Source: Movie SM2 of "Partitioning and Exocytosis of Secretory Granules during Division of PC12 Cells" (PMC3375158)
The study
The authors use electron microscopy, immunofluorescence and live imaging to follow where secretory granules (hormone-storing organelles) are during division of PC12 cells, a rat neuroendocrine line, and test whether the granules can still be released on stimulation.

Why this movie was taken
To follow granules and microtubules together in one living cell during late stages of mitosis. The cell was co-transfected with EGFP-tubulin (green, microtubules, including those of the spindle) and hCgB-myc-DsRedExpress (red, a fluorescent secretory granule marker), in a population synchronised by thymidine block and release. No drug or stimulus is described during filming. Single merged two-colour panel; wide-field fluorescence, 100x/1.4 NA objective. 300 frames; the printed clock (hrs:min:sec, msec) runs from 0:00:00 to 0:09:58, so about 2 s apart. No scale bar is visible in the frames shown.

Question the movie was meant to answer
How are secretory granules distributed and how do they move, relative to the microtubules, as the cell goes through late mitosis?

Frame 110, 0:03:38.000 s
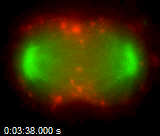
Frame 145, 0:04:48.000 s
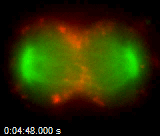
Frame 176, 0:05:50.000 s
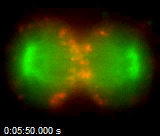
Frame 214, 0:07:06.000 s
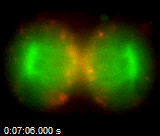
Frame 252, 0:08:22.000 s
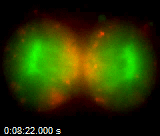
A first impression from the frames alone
Granules gather at the closing equator, then part from the midplane into one column per daughter while the neck is still open. Frames: scattered equatorial puncta become an uneven band by about 4:48, resolve into bright clusters by 5:50, and separate into two facing columns by about 6:32-6:50. Marker haze stays between the columns. Inference: squeezing by the furrow explains the gathering simply. Clearing of the exact midplane before the neck closes needs something more, such as outward cytoplasmic flow, exclusion by a dense midzone or ring, or a switch from plus-end to minus-end transport. Established elsewhere: other organelles can be concentrated at the furrow by microtubule-dependent means. Refocusing could exaggerate the split, because puncta blur at about the same time.

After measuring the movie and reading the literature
Granules gather at the furrow, then split apart
In one closely filmed dividing hormone-storing cell, the visible secretory granules first collect across the middle and then draw apart into one column per daughter, starting a minute or more before the waist reaches its narrowest measured width; what moves them is not known.

First, what could not be tested: there is no inert tracer, inhibitor or three-dimensional stack, so no cause is established, and the movie tests of squeezing disagree.

What is seen, in one of one well-sampled cell, is that granules collect across the closing equator and then part into one column per daughter. Equatorial punctate contrast rises fourfold by frame 181. The central strip then loses its puncta, from 1.6 times the equatorial average at frame 161 to 0.14 at frame 201, while punctate signal on both flanks more than doubles. Parting starts at about frames 160-175, while the measured neck is still shrinking from 51 to 40 pixels. Polar granules stay sharp, so whole-cell refocusing did not cause it. One of two other movies, SM1, repeats the gathering and parting, but at 45 s per frame it cannot say whether parting precedes narrowing. SM3 shows only the final separation.

Only in-focus puncta are known to clear. Raw red in the middle stays at 87-92% of the columns, and tubulin dips at least as much. The paper itself notes an out-of-focus midbody late in the movie.

The reader held that squeezing explains gathering but that clearing needs more. Squeezing itself drives outward flow, so it cannot be dismissed. Column spacing follows one over neck width squared to within 17% during parting, and the columns drift about 40 times slower than the paper's directed granules (scale). Several results count against squeezing alone. A steady drift fits spacing better, and spacing keeps growing after the measured neck stops narrowing. Recognisable puncta compress sideways as predicted but stretch along the axis far too little, although a synthetic control was recovered. Tracks show no velocity gradient during parting. Flow helped by exclusion from a crowded midzone is my preferred account, at even odds; exclusion alone, slow transport and focal loss remain open.

The source paper already shows the start and end of this from the same movie: Figure 7 has midzone gathering at 4:20 and 5:40 and two-sided accumulation at 7:54, Figure 8 shows midbody exclusion, and the Discussion credits ring constriction. The nearest other opened paper reports HeLa mitochondria gathering at the furrow with a late dip, attributed to exclusion from bundled microtubules. What remains new is the timing of the parting in one cell, a refinement and not a new phenomenon.

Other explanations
(a) Exclusion by dense midzone microtubules or ring as main cause, about 25%: for, granules are absent from the midbody by immunofluorescence and EM, mitochondria show the same late dip, and parting outlasts measured narrowing. Against granule specificity: tubulin dips at least as much in the midplane, although out-of-focus light weakens this. (b) Net transport away from the midplane, such as a motor switch, about 15%: for, steady drift fits slightly better and granules lie on spindle microtubules. Against: drift is about 40-fold slower than directed runs and granules stop at the bridge bases; slow net drift of bidirectional runs is not excluded. (c) Focus or projection, about 10%: for, midbody out of focus late and raw haze persists. Against: flanks gain signal while the centre loses it, polar sharpness holds, and SM1 repeats the parting.

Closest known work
PMC3375158 (source, opened): same movie, same gathering and later two-sided accumulation, constriction explanation; lacks the parting time course. PMC3749163 (opened at search passages): HeLa mitochondria gather at the furrow in a microtubule-dependent way, and a late dip at the furrow is attributed to exclusion from densely bundled midzone microtubules; different organelle, staged profiles rather than a parting track. PMC3310825 (abstract only): Rab11-FIP3 endosomes enter furrow and midbody. Tooze and Burke on AtT20 granules, which accumulate in the midbody, is known only through the source paper; the search did not find it. Left as new: the parting time course in one cell.

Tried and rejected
Whole-cell refocus or stage jump: rejected. Photobleaching or loss of central signal alone: rejected. Squeeze law as a decisive test: rejected, because a straight line in time fits better and the exponent depends on how the neck is measured. Punctum velocity gradient: mixed. Present at 120-150 (slope 0.0033, p 0.025, n=15, before parting), absent at 150-175 (n=20), 175-200 (n=12) and 200-225 (n=13), when parting occurs; tracks are short and noisy. Affine registration with synthetic control: compression fits, stretch falls short. Two-peak fits before about frame 166 are unreliable, as no dip exists yet. First SM1 bridge width was too noisy; repeated along the bridge axis.

